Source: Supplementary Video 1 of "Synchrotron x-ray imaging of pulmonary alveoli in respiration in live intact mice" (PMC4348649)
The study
The authors use synchrotron tracking X-ray microscopy to film alveoli, the small gas-exchange air spaces, in the lungs of live, anaesthetised, closed-chest mice (8-week-old male BALB/c nude) and measure their size and inflation at lung apices and bases.

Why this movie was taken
It accompanies radiographs of the right upper lung apex and left lower lung base at the ends of expiration and inspiration. The first and last frames show one unlabelled grey panel, so which region is shown is unsure. There is no dye or marker: contrast comes from X-ray absorption and refraction at tissue-air boundaries, which outlines alveoli. Each frame is a 2-D projection through the body, so structures at different depths overlap. Mice were ventilated through the trachea (160 µl per breath, 100 breaths/min, about 200 ms inspiration and 400 ms expiration, no positive end-expiratory pressure). Imaging was at 125 frames/s (8 ms) with a field of about 1 mm × 1 mm; no clock or scale bar is visible, and the movie's playback interval is not stated.

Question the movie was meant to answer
How does the lung in the field move during breathing, and can individual alveoli be followed?

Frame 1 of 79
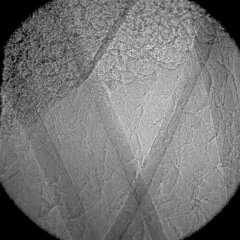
The lung fills the upper part of the field, and its alveoli, thin-walled air sacs where blood takes up oxygen and releases carbon dioxide, produce the dense speckle there. Each air-tissue boundary bends X-rays, so many overlapping alveoli sum into this texture. It stops at an irregular margin, beyond which airless tissue, probably chest wall and neighbouring soft tissue, lacks speckle. The long straight bands, some crossing, are most likely ribs at different depths. Several ribs in one view suggest a field wider than the stated 1 mm, so I would not size alveoli from it.

In a ventilated mouse, tracheal pressure inflates the lung against the chest wall and diaphragm; during expiration, elastic fibres and surface tension drive recoil, while surfactant helps keep small alveoli open. Filming asks how far the tissue travels with each breath, and whether single alveoli can be followed through it.

The lung is aerated now, as its speckle shows. Near the margin, where the lung is probably thinner, rounded outlines emerge that may be single alveoli or small overlapping groups. One frame cannot establish the breathing phase. A margin bordering airless tissue fits either base or apex, so the region also remains open.

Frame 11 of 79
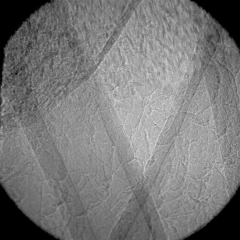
The lung has begun to inflate, moving its margin into territory that was airless before. It is still between frames 1 and 2, as expected for the pause at the end of expiration, starts to move by frame 3 and then accelerates steadily. By now its speckle has advanced by roughly 9% of the field's width, reaches farther between the crossing ribs, and is drawn into streaks along the direction of travel. The rib crossing shifts only about 1% of the width and keeps crisp edges, so the lung is sliding against the chest wall. Pleural fluid normally lubricates this motion.

Ventilator pressure is probably driving air in, stretching elastic fibres and unfolding or enlarging alveoli. This view cannot say how much is alveolar expansion and how much is tissue carried along. The rounded outlines near the margin set off with the speckle, so they belong to the lung, but they then smear because the tissue moves during each exposure, and single alveoli cannot be followed here. If every 8-ms frame was kept, 79 frames would span about one 600-ms breath, which fits an early inspiration now.

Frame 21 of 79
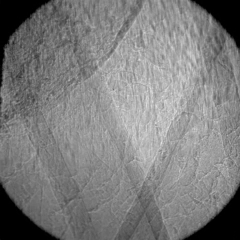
The lung is still inflating, and its leading edge has pushed well beyond its earlier reach, by roughly another quarter of the field's width. Speckle now runs deep into the wedge between the crossing ribs and covers the upper part of one rib that was clear before, while fine streaks appear in neighbouring rib spaces that were smooth. The rib crossing moves far less than the lung edge, so chest wall movement alone cannot explain the advance.

Ventilator pressure is probably still stretching the tissue, with each region's expansion adding to the displacement of the margin. Strong streaks show that the lung has not reached its end-inspiratory standstill. At 8 ms per frame, it would be about 150 ms past the start of movement, within the 200-ms inspiration.

The chest wall moves too. Curved lines near the ribs drift steadily sideways, by about 3% of the field's width over these frames, while speckle sweeps past them in another direction. They therefore belong to the chest wall, probably shifting as the rib cage is pushed outward. Overlap and blur still prevent following single alveoli here.

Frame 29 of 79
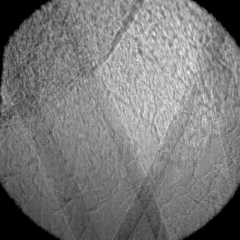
The lung reaches full inflation and turns into expiration. Its streaks shorten into grains through frames 24 and 25, and at frame 26 the speckle is crisp across the whole lung, so the tissue is momentarily almost still. By frames 28 and 29 slanting streaks return and the margin has begun to draw back, while the rib crossing hardly moves. At 8 ms per frame, the stop comes about 190 ms after movement began, closely matching the 200-ms inspiration.

The ventilator has probably stopped pushing air in and opened to expiration. With no positive pressure holding the lung open, stretched elastic fibres and surface tension in the alveolar lining can drive recoil at once, which would explain why the standstill is so brief.

The standstill also gives the best chance of seeing alveoli: at frame 26 a fine network of outlines appears in the thinner lung near the margin. Some may be alveolar walls, but overlapping depths prevent certainty, and renewed motion soon blurs them.

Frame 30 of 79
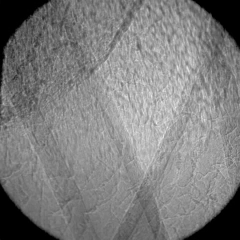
The lung is recoiling in early expiration, and its tissue is already moving fast. In one frame, probably 8 ms, the speckle draws back from the narrow end of the wedge toward the main lung mass, leaving the area beside the rib crossing smoother. The crossing and the fine curved lines near it stay almost fixed, so the lung is again sliding past the chest wall rather than being carried by it.

Passive recoil is probably driving this: stretched elastic fibres and alveolar surface tension push air out through the open airway, with the greatest elastic pressure just after full inflation. The drawn-out streaks fit rapid tissue travel, but do not show how much each alveolus has shrunk. The fine outlines in the thinner lung have now largely blurred, so individual alveoli cannot be matched confidently even between these neighbouring frames.

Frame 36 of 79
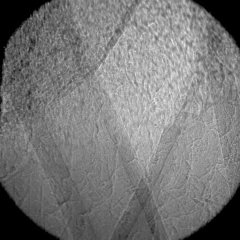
The lung is deflating at close to its fastest pace and only begins to slow at the end of this stretch. Its speckled edge withdraws from the tip of the wedge between the crossing ribs by about an eighth of the field's width, leaving that space and the lower part of the adjoining rib nearly smooth. The marginal tissue retreats at about 2% of the width per frame until frame 35, slightly faster than the lung deeper in, then eases. Streaks shorten by frame 36, as expected when tissue travels less during each exposure.

This fits passive recoil. Fully stretched fibres and alveolar surfaces keep up the driving pressure at first; as air leaves they lose stretch, so outflow should fall and expiration slow, as it starts to do about 80 ms after the standstill if each frame is 8 ms. The faster travel near the free edge is what summed shrinkage of the lung behind it would produce.

The chest wall also settles inward, but by about 1% of the width. Grains are sharper, yet no alveolus can be traced with confidence.

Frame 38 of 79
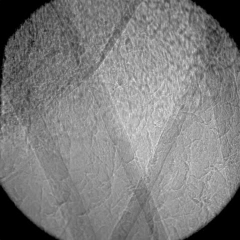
The lung is still deflating, and the tissue beside its margin has slowed to about the pace of the lung deeper in, a little over 1% of the field's width per frame. The margin had been moving faster, so it has slowed more, but it is not close to rest. In the upper part of the wedge between the crossing ribs, slanting streaks give way to small rounded outlines, and the rib edge beside them emerges more cleanly. The rib crossing barely moves.

With much of the stretch already released, recoil pressure is probably falling, so air leaves more slowly through the airways. The equal pace of margin and deeper lung suggests that the tissue between them is changing little in length over these frames, although overlapping layers at different depths make this hard to prove.

Some rounded outlines may be alveoli, but they appear only as the blur lifts and cannot be matched with earlier ones.

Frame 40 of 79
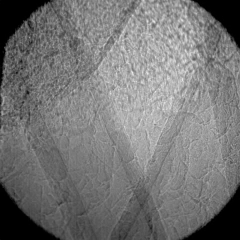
The lung keeps recoiling, and its thin edge withdraws further from the wedge between the crossing ribs. The rounded outlines there give way to nearly smooth ground within two frames, while more of the adjoining rib's upper edge is exposed. A dark branching line within the lung, possibly a vessel or a fold between lobes, moves steadily toward the main lung mass, while the rib crossing stays almost fixed.

The lung above the wedge and the marginal tissue retreat together at a little over 1% of the field's width per frame. Streaks remain longest where the projected lung is thickest, which need not mean that it travels faster: there, many overlapping layers blur together.

Continued retreat about 110 ms after the standstill, if frames are 8 ms apart, still fits passive expiration. No alveolus can be tracked securely: the outlines change as overlapping layers move past one another.

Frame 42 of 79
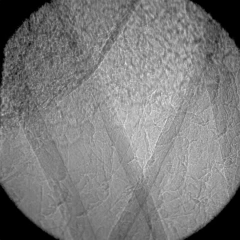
The lung is still emptying, with its thin edge withdrawing a little further from the wedge. Speckle retreats toward the main lung mass, uncovering more of the adjoining rib's upper end, and the dark branching line creeps the same way, changing shape as it goes. The pace falls from about 3 to 2 parts in 240 of the field's width per frame, while the rib crossing scarcely moves, so pleural sliding continues. Less stretched fibres and alveolar surfaces probably now provide a weaker recoil.

Fine lines left in the wedge sharpen but stay nearly in place after the speckle has gone, so they probably belong to the chest wall rather than to marginal alveoli. On the far side, the border of the denser region stays put as lung speckle moves through it. It behaves like the ribs rather than like a lung edge, so it probably marks tissue overlying the lung in projection. Its grain looks softer at frame 42, but contrast drops in the airless chest wall at the same moment, so the beam rather than the lung is the likely cause.

The coarse rounded texture above the wedge changes too much between frames to follow any single alveolus.

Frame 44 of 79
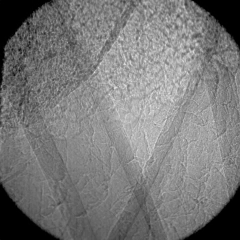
The lung is still deflating, but its motion is now slow enough for much of the tissue to come into focus. The speckled edge draws back a little more along the rib on one side of the wedge, exposing more of its upper end, while the rib crossing stays nearly fixed. Above the wedge, streaks shorten into rounder grains by frame 44, so the tissue there travels less during each exposure, about 1% of the field's width per frame. This fits recoil running down about 140 ms after the standstill, if frames are 8 ms apart, although the lung still has some way to travel.

Below the border of the denser region, the rounded edge of thin lung is becoming visible as it withdraws, so that side is emptying along with the lung above the wedge.

Rounded outlines in the thinner lung are clearer and some may be alveoli. Patches of texture can now be recognised from one frame to the next, but each patch holds many overlapping walls, so the match is of tissue, not of a single alveolus.

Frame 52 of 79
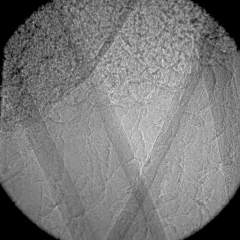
The lung keeps emptying and slows gradually. The lung above the wedge retreats at about 1% of the field's width per frame at first and about 0.6% by frame 52, while the rib crossing barely shifts. As the streaks vanish, the margin resolves into a fine scalloped border in the wedge, and a large rounded tip of thin lung stands out below the denser region. About 210 ms after the standstill, if frames are 8 ms apart, this steady slowing fits recoil pressure fading as stretched fibres and alveolar surfaces relax. With no end-expiratory pressure, the lung is probably heading for a low resting volume, where surfactant normally helps keep alveoli open.

The margin now moves only about two-thirds as fast as the lung seen just behind it. Since a uniformly shrinking lung should move most at its free edge, the two textures probably lie in layers at different depths that slide past each other.

A cluster of rounded outlines beside the rib can be followed across these frames, moving inward with the tissue. It may contain one or a few alveoli near the thin edge, though overlapping walls could form the same rings. Deeper lung is also crisp but too crowded to assign outlines to single alveoli.

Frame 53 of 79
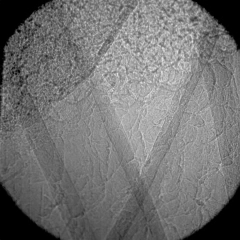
The lung goes on deflating slowly and all together. In this one step the tissue above the wedge draws back by about 0.6% of the field's width and the thin margin by slightly less, in line with the steps before, while the rib crossing does not move. If frames are 8 ms apart, a weak recoil is still pushing air out.

The denser lung's speckle retreats with the rest. The dark strip beside it looks altered, but brightness changes across the whole field in this frame, including airless chest wall, so this is a flicker of the beam rather than a nudge from the heart. The strip keeps its width and moves through the breath by about as little as the ribs, so it probably belongs to the chest wall or another fixed thoracic structure, not to the lung.

Near the rib bordering the far side of the wedge, a rounded cluster stays recognisable as it moves inward. Outlines within it rearrange, so following is possible for the group of air spaces, while sliding of overlapping walls can remake an apparent alveolus.

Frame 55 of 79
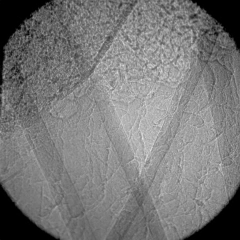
The lung is still giving up the last part of the breath's air. The scalloped margin near the rib bordering the wedge creeps inward in even steps of about 0.4% of the field's width per frame, and the lung behind it moves slightly faster, while the ribs stay put. Both textures share one slow decline, as expected when recoil pressure is fading.

Below the denser region, the large rounded outline shrinks a little as it slides toward and behind that region's fixed border. It moves with the lung, carries fine texture of its own, and is wide beside the lung's grain, so it is probably the tip of a thin lung edge holding several air spaces rather than one alveolus. The shading around the denser lung changes with the beam, which also brightens and dims the chest wall, so it shows no separate push from the heart.

The small cluster by the rib remains recognisable, but its inner walls still rearrange.

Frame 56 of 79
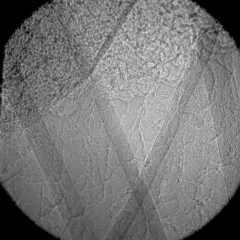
The lung keeps withdrawing slowly, with no abrupt change in this frame. The thin margin and the lung behind it take a step of about the same size as the previous ones, around 0.4 to 0.6% of the field's width, and the ribs and the fine angled line beside the margin stay fixed, so the lung is still sliding past the chest wall.

Where the margin overlaps the upper end of the rib on the far side of the wedge, the dark overlapping patch looks lighter. The illumination shifts in this frame across the whole field, so the change does not show that lung was suddenly pulled away or that the heart pushed it. The patch is smaller than several frames ago, as expected from slow recoil.

The rounded cluster beside the rib remains recognisable and moves in with the margin. Ring-like outlines sharpen at the top of the wedge, but such sudden clarity probably reflects walls lining up in projection, not alveoli opening.

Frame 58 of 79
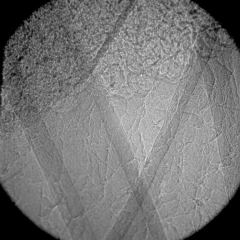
The lung's retreat stops slowing for a moment. The tissue above the wedge and the cluster beside the rib move inward slightly faster at frames 57 and 58 than just before, at roughly 0.5 to 0.7% of the field's width per frame for the deeper lung, and its grain softens a little at frame 57. The ribs and the fine lines between them stay fixed, so this is lung sliding against the chest wall.

The denser lung's speckle shares the small rise, which therefore affects the lung as a whole. Passive recoil alone should keep fading, so something may have added to it; a heartbeat squeezing or shifting the lung is a plausible cause, though no heart wall is visible and the change is small.

The large rounded tip below the denser region is still there and continues to slide behind that region's border; it looks fainter because the beam is dimmer over the lung in this frame. The rounded cluster remains recognisable with clearer rings, but rearranging inner outlines still prevent confident tracking of one alveolus.

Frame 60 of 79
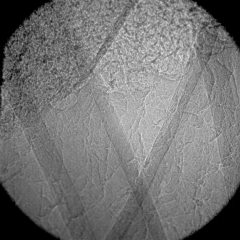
The lung resumes its slowing. By frame 60 the tissue above the wedge retreats by about 0.5% of the field's width per frame, down from about 0.65% one frame earlier, and the thin margin sits slightly farther in, while the ribs stay fixed. The denser lung slows in the same way and does not move back, so what added to the recoil in the previous frames was brief and shared by the whole lung.

The large rounded tip below the denser region is a little smaller again as it slides behind the fixed border. It stands out more clearly than at frame 58 only because the beam has brightened over the lung, so it marks one continuous withdrawal rather than a structure that comes and goes.

The cluster by the rib keeps its lower arc as it creeps inward, so its outer border can be followed. Its inner walls still change, so it cannot be called one alveolus.

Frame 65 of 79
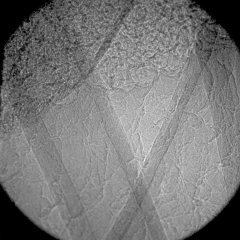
The lung's deflation has slowed markedly. The tissue above the wedge now moves by about 0.25 to 0.3% of the field's width per frame, half its pace at frame 60, and the thin margin by less, while the ribs stay fixed. About 310 ms after the standstill, if frames are 8 ms apart, this fits the tail of passive expiration, with little recoil pressure left. Lung at the margin is still aerated, so it has not visibly collapsed despite the lack of end-expiratory pressure; surfactant probably helps. Later tomography of live mouse lungs, including ventilation without end-expiratory pressure, likewise reported no alveolar collapse and reopening (PMC11434049).

The denser lung slows in step with the rest. The large rounded tip below it shrinks to a thin rim from about frame 63 as it slides behind the fixed border. Shading over the denser lung at frame 65 matches a dip in the beam there.

The cluster by the rib can be followed throughout, its scalloped lower border drifting slightly inward. Tracking therefore works for a group of air spaces in this quiet phase, though its inner walls still overlap too much to isolate one alveolus.

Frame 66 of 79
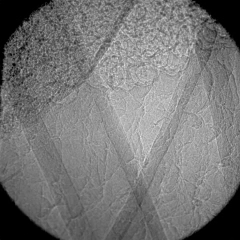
The lung is close to its resting volume but still creeping toward it. The tissue above the wedge moves in by about 0.3% of the field's width in this step and the thin margin by about 0.2%, much as in the frames just before, while the chest-wall lines stay fixed. If frames are 8 ms apart, this is a very weak recoil rather than a stop.

Beside the rib bordering the far side of the wedge, the arcs of the scalloped margin and the rings within it stand out more clearly, and a second rounded cluster in the middle of the wedge gains a distinct outline. The lung did not slow in this frame, and the beam brightened over it after a dim frame, so better illumination is the likelier reason for the gain than tissue coming to rest.

Both clusters' outer borders can be matched between frames, but their inner rings may still be overlapping walls rather than single alveoli.

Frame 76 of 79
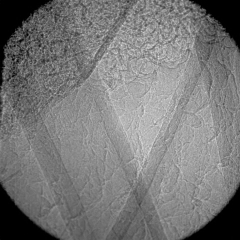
The lung is still losing a little volume. Over these frames the thin margin withdraws by about 1% of the field's width and the lung behind it by about 3%, while the rib crossing stays fixed, and the clusters in the wedge and beside the rib travel inward together in small steps. About 400 ms after the standstill, if frames are 8 ms apart, this slow creep fits the last of passive recoil, near the planned end of expiration. Slow stress relaxation of the tissue may add to it.

The creep is not quite even: all parts of the lung, including the denser part, speed up slightly around frames 71 to 73 and then slow again. A similar small rise came around frames 57 to 58, about 110 ms earlier, an interval a mouse heartbeat could produce. Two rises are too few to prove a rhythm. The rounded tip below the denser region finally slides out of sight behind its border.

The cluster in the wedge keeps its nested rings as it moves, making it the best tracked feature so far; whether any ring is a single alveolus remains uncertain. A smooth circle left in the cleared wedge lies outside the lung's speckle and probably belongs to the chest wall.

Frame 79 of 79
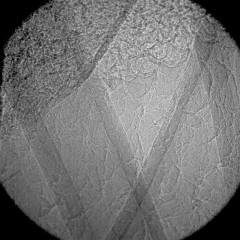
The lung has all but stopped at the end of expiration. Its thin margin, the nested-ring cluster in the wedge and the cluster beside the rib hardly move against the fixed ribs, and the lung behind them creeps by less than 0.2% of the field's width per frame. Recoil has probably run down, with remaining stretch nearly balanced by the chest wall's outward pull.

No new inflation has begun. Movement first showed at frame 3, so a 600-ms breath at 8 ms per frame should restart at about frame 78. The small delay means that this breath lasts slightly longer than 600 ms, or that the frames are slightly closer together than 8 ms.

The lung has also nearly returned to where the movie began: the texture above the wedge matches the first frame with an offset of under 1% of the field's width, lying slightly farther in now.

Across this breath, the movie clearly shows the lung sliding past the ribs. Patches of lung and groups of air spaces can be followed through much of expiration, best late in it, but single alveoli cannot be confidently matched from full inflation to rest.

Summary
The mouse lung is an elastic organ that the ventilator inflates and its own recoil empties. If frames are 8 ms apart, one breath runs as follows. The lung is still at frames 1 and 2, moves by frame 3 (16 ms), and inflates, its margin sliding past the ribs, until a brief standstill at frame 26 (200 ms). That is about 190 ms of inspiration. Stretched elastic fibres and alveolar surface tension then probably pull it back, fastest at about frames 29–35 (224–272 ms) and ever more slowly afterwards. From frame 45 on, the retreat decays with a time constant of roughly 110–170 ms. The tissue is almost still by frame 79 (624 ms), with no new inflation yet.

Lung at the margin remains aerated without end-expiratory pressure, so no gross collapse is visible there; surfactant normally helps keep alveoli open. The chest wall moves too: the rib crossing shifts by about 4% of the field's width and returns, while the lung margin travels nearly half of it. The denser part of the lung empties in step with the rest; its changing shade is beam flicker.

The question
The movie answers the question partly. It clearly shows how the lung moves: the margin advances in frames 3–26 and withdraws afterwards, travelling more than ten times as far as the rib crossing. It does not show individual alveoli followed through a breath. Motion blur hides outlines in fast phases, and overlapping layers rearrange them. The standstill at frame 26 gives a brief sharp view. Patches of lung texture can be tracked from about frame 43 to the end, and rounded clusters within them best in frames 48–79, but each may contain several alveoli. Other work puts live mouse alveoli at about 80 µm across at end-expiration (PMC10066015), but without a scale bar or a confirmed region this movie gives neither alveolar sizes nor a comparison of apex with base.

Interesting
1. Lung above the wedge in frame 79 matches frame 1 to within 1% of the field's width, so the lung probably returns to nearly the same configuration each breath. I am fairly confident of the return, less so for single alveoli. Registering end-expiratory frames over many breaths, with and without end-expiratory pressure, would test it.

2. The whole lung's slowing is interrupted twice, around frames 57–58 and 71–73, about 110 ms apart, while the chest wall barely moves. A heartbeat could do this: it would mean about 530 beats per minute, between rates measured in anaesthetised mice (about 250–380) and the roughly 600 of waking ones (PMC11508169). With only two rises my confidence is low to moderate. Simultaneous ECG during a breath hold would test it.

3. Late in expiration the thin margin moves only about half to two-thirds as far as the lung seen just behind it, and both still creep about 400 ms after full inflation. A uniformly shrinking lung should move most at its free edge, so layers or lobes at different depths are probably sliding past each other and emptying unequally. I am confident of the difference, not its cause. Imaging the same breath from two angles would separate the layers, and airway flow recordings would show whether the creep is continued emptying or tissue relaxation and redistribution between regions.

